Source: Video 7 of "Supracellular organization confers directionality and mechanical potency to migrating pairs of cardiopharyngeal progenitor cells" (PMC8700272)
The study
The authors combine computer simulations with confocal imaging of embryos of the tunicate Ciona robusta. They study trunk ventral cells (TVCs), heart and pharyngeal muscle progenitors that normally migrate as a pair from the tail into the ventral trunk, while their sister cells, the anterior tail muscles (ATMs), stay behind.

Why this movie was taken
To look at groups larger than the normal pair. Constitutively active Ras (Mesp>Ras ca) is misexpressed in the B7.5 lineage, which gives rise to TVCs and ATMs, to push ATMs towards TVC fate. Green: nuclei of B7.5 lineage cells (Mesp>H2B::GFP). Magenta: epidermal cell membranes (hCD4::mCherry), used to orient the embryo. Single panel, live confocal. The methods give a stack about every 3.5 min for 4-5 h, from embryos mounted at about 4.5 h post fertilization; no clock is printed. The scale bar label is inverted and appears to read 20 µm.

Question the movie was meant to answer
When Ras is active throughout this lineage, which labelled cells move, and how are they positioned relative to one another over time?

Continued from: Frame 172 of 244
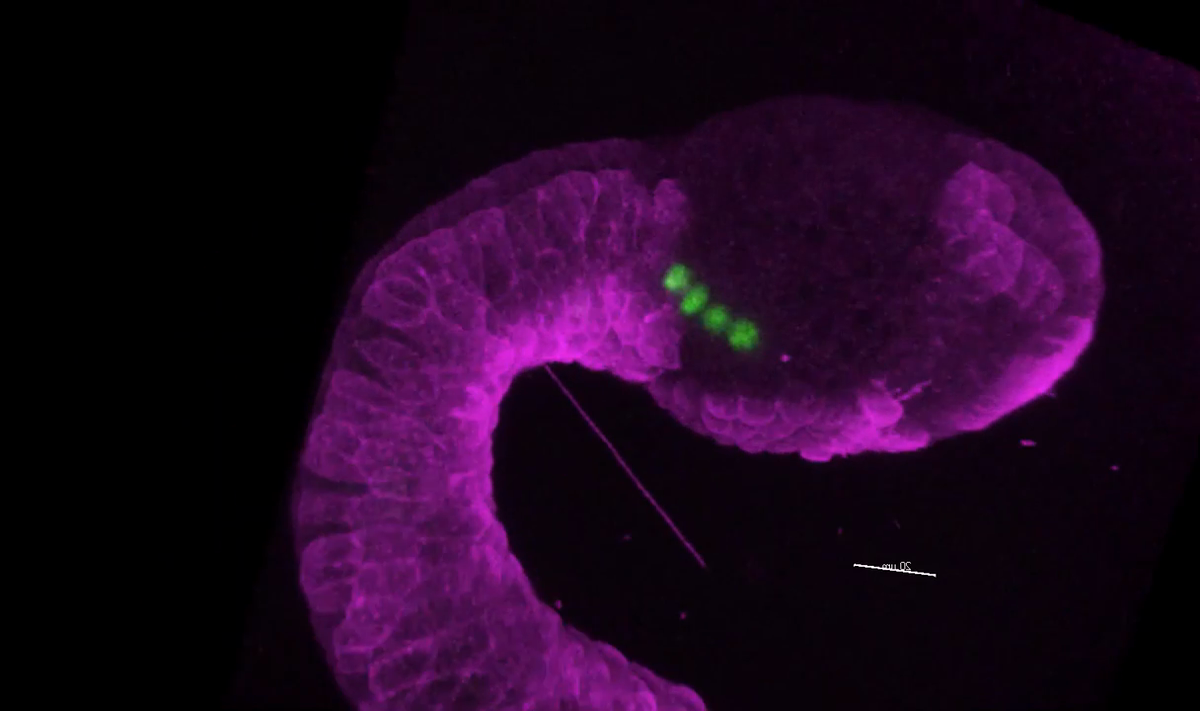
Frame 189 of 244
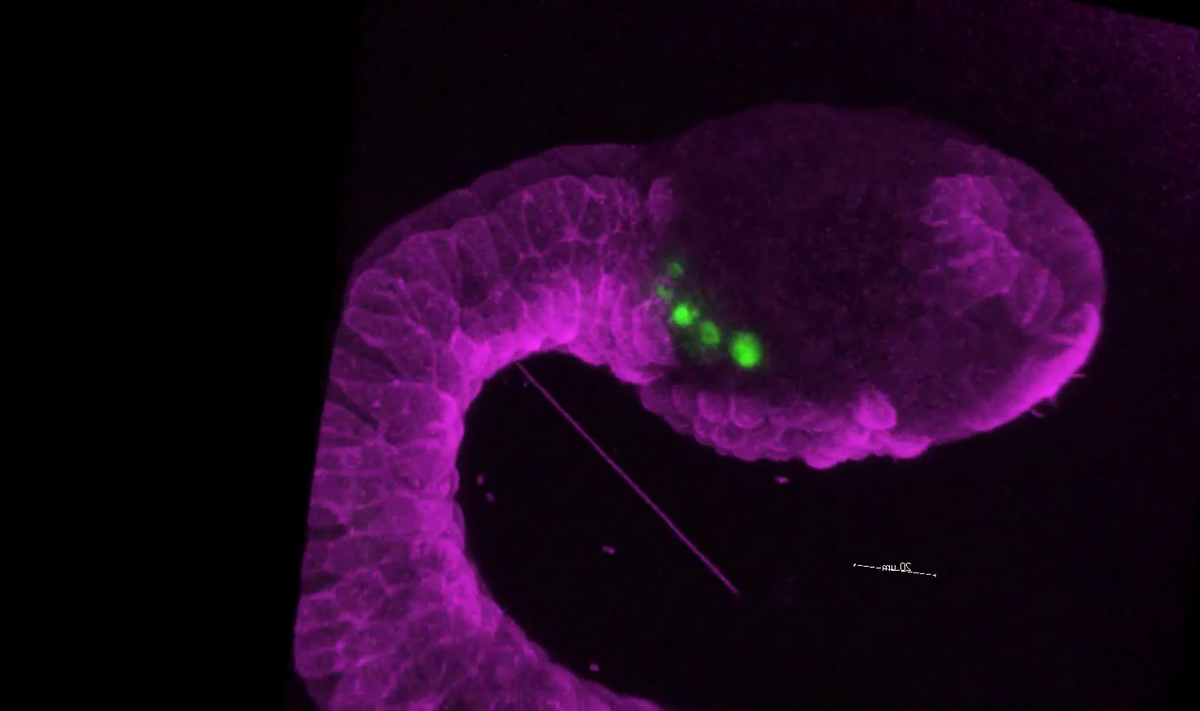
The last cell of the file has divided, so the group now holds five H2B::GFP nuclei. Its chromatin first turns faint and diffuse, then condenses into a bright bar resembling a metaphase plate, and finally resolves into two small, dim nuclei about 6 µm apart. The plate lay roughly along the file and the daughters separate across it, so the spindle was probably turned across the direction of travel. This is the first clear mitosis in the movie. Wild-type ATMs normally differentiate into muscle, whereas TVCs divide after migrating, so division would fit a Ras-driven, TVC-like programme, but this cell's origin is not proven.

The leader moves about 4 µm ventrally, roughly half of it shared with the trunk, and the gap behind it widens from about 7 to 10 µm. The next two cells shift slightly backward but keep their order, so the group is stretching without visibly breaking up. Cells often round up and lose traction in mitosis, which could hold back the rear. Meanwhile the tail's concave bend opens by several micrometres, consistent with elongation.

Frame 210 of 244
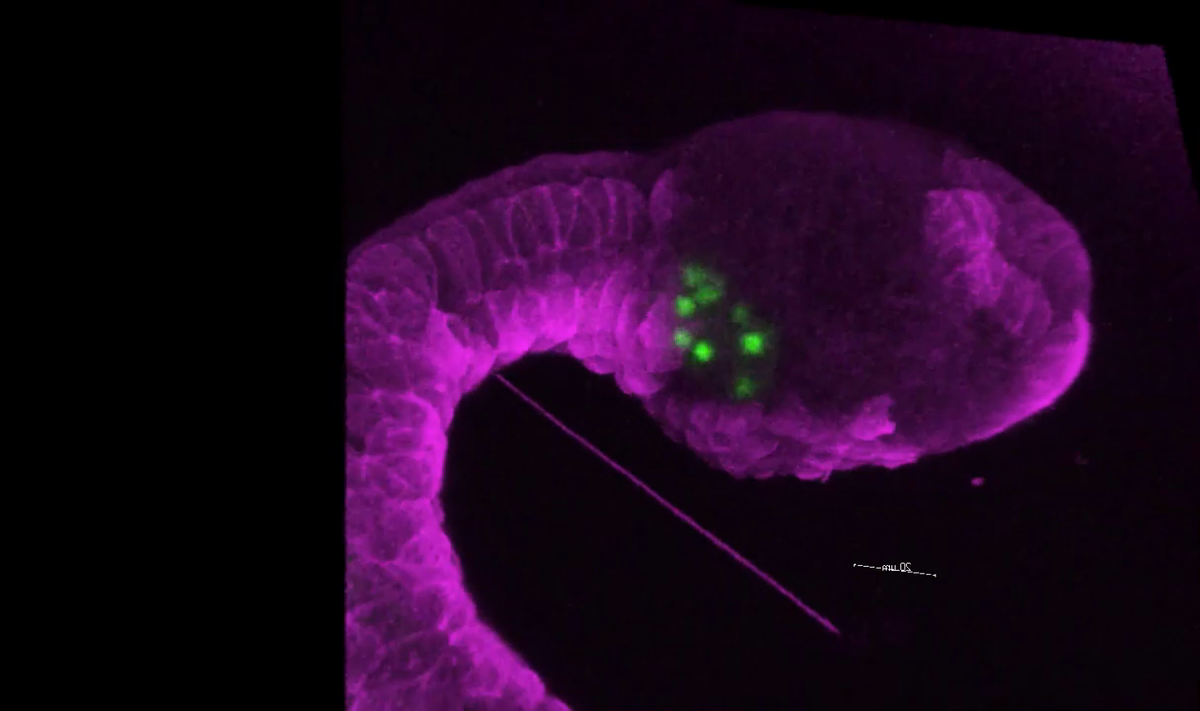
The remaining three B7.5 cells now divide, turning the single file of four into a group of eight nuclei. Their H2B::GFP chromatin condenses into bars lying along the file by about frame 193, and daughters then separate across it: the second cell first (frame 198), then the third and, last to part clearly, the leader (frame 202). Following sisters from stack to stack gives two roughly parallel rows of four.

In normal Ciona, left and right TVCs meet near the ventral midline and divide asymmetrically in the mediolateral direction, giving small median heart precursors and large lateral second TVCs (PMC5809146). All four cells dividing close together and across the file strengthens the case that active Ras gave would-be ATMs a TVC-like programme. Fate and daughter-cell size are not labelled, and this side view cannot show whether the daughters part mediolaterally.

The group's front has barely advanced; much of the new breadth comes from daughters moving apart. Few micrometres are gained during these mitoses, probably because dividing cells round up and loosen their grip. The last cell divided only two or three stacks earlier, roughly ten minutes, so a shared developmental timer with some cell-to-cell spread is likely; leader and trailer TVCs are often out of step in S phase in normal embryos too (PMC12705688). The tail keeps shifting away from the trunk, consistent with elongation.

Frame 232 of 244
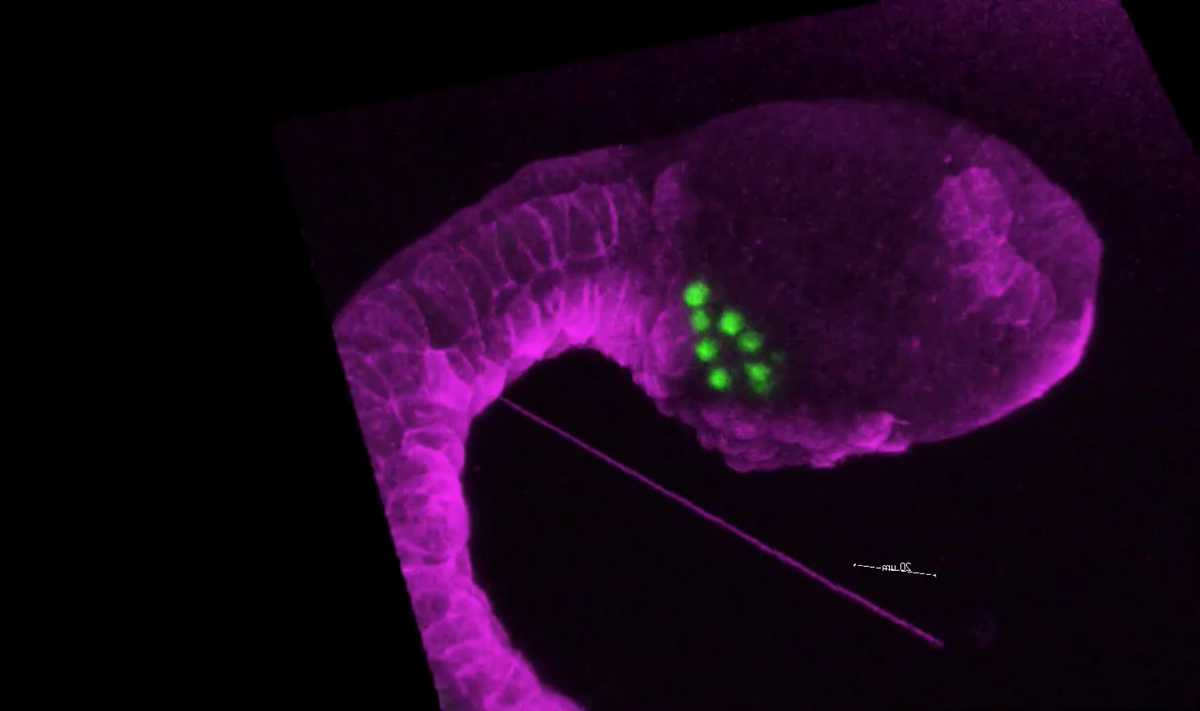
The daughters have left mitosis and settled into a cohesive two-row group that still shifts ventrally, so the divisions did not end the group's movement. The diffuse H2B::GFP patches at the trailing end resolve into compact round nuclei, consistent with chromatin re-forming interphase nuclei. All eight are distinct until about frame 223; the leader's two daughters then overlap at the ventral front as one moves down over the other. No second round of division is visible.

Most nuclei shift about 5–9 µm, gradually and mainly ventrally, while the trunk's ventral margin moves a few micrometres the opposite way; the embryo turns during the interval and a roll could contribute. The daughters also rearrange: the last cell's two daughters, born side by side across the file, swing until they lie one behind the other. The row nearer the tail therefore now holds both of them plus one daughter each of the third and second cells, almost evenly spaced at about 7 µm.

Daughters staying together suggests that adhesion or shared guidance survives division, and no labelled nucleus is seen in the imaged tail, as expected if active Ras recruited would-be ATMs. A very faint spot just ahead of the group is too weak to identify; it could be a deep cell of the opposite side. Heart versus pharyngeal muscle fate remains untested. The tail's concave side swings back toward the trunk, reversing its recent opening.

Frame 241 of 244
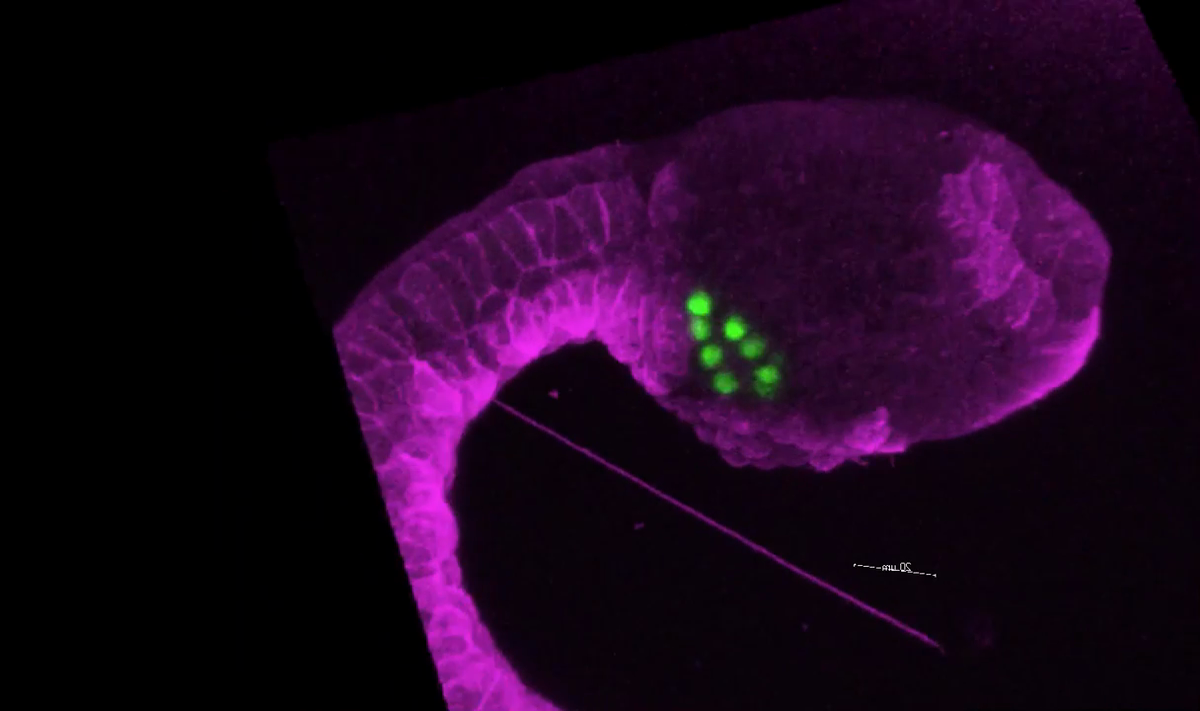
The eight-cell B7.5 group is holding together as a compact two-row cluster, with only slight further movement. No nucleus condenses or divides. The hindmost nuclei shift about 2 µm ventrally while those at the ventral front move about 1–2 µm, mostly anteriorly. The trunk's front advances by about 2 µm too, so the forward part may be passive. The rows shorten only by about 1 µm, too little to claim that the rear is actively catching up. The leader's two daughters still overlap at the ventral front, so only seven nuclei stand clear.

Near the end of the movie, no labelled nucleus on this side is seen in the imaged part of the tail. This fits active Ras recruiting the would-be ATMs into one migrating group: a diamond became a single file, and divisions across that file followed by some rearrangement of daughters made two rows. The cells' fates and attachments remain unlabelled.

The distal tail swings about 3 µm away from the trunk again, so the earlier reversal was brief.

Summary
In normal Ciona, only TVCs keep FGF/MAPK–Ras signalling, which turns on motility; ATMs stay in the tail. Here active Ras bypasses that choice. The 244 frames hold 57 confocal stacks, each repeated four or five times. At the stated 3.5 min per stack they span about 3.3 h (0.8 min per frame), less than the stated 4–5 h, so times are approximate.

Through frame 78 (about 1 h), the B7.5 cells rearrange at the trunk–tail boundary as the tail elongates and bends, without clear crawling. A fourth nucleus becomes distinct by frame 90, probably from depth or reporter build-up. By frame 120 (about 1.6 h) the diamond has become nearly single file. Clear advance into the ventral trunk follows by frame 146, and followers close the gaps by frame 172. The last cell divides by frame 189 (about 2.6 h), and the other three by frame 202, across the file. Eight nuclei are then distinct until two overlap near frame 228; the two-row group still shifts ventrally and persists to frame 241. Adhesion or shared guidance probably holds the cells together, but neither is labelled here; in the paper's membrane-labelled Ras movie (Video 8) four cells stay in contact throughout.

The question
All four labelled cells followed on this side move into the ventral trunk, and none is seen in the imaged tail. They begin as a cluster (frames 56–90), intercalate into an oblique file with one persistent leader (frame 120), advance in that order (frames 146–172), and become two rows through division and some rearrangement of daughters (frames 189–241). The leader is the nucleus nearest the trunk from the start, but second place goes to a cell that began farther off dorsally and slipped in ahead of the leader's original neighbour. A supernumerary group can therefore polarise into one leader and several followers.

The movie answers arrangement fairly clearly, but recruitment only partly. ATM origin is inferred from cell number; early lineage is not traced, and the opposite side is lost. For comparison, in the paper's two-cell movie (opened as Video 9) two labelled cells lengthen within the tail while a pair moves along the ventral trunk. Embryo bending and rolling also contribute to apparent movement.

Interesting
1. The last cell divides first, with the other three following two or three stacks later (roughly 10 min). Leading position might delay mitosis, the rear cell could be a would-be ATM with a different cycle, or this may be ordinary spread: leader and trailer TVCs are often asynchronous in S phase (PMC12705688). The order is clear; the cause is a guess. Lineage tracing with a cell-cycle reporter across many embryos would separate these.

2. The metaphase plates lie along the file and daughters part across it. Normal TVCs divide mediolaterally, and active M-Ras driven in TVCs alters orientation or asymmetry in under half of embryos (PMC5809146), so orientation may be largely preserved here. The projected orientation and sister pairs are clear; the depth direction is not. The last cell's daughters later swing into line with the file. Spindle and membrane labels in 3D, with cadherin or matrix-adhesion perturbation, would test what orients and holds them.

3. The diamond becomes a file before much net advance. Cells might sort by motility or polarity, or be squeezed at the trunk–tail boundary. The rearrangement is reasonably clear, although rolling may exaggerate it; Video 8 shows a similar change from cluster to file. Protrusion imaging, mosaic inhibition of motility in single cells, and blocking tail bending would discriminate.

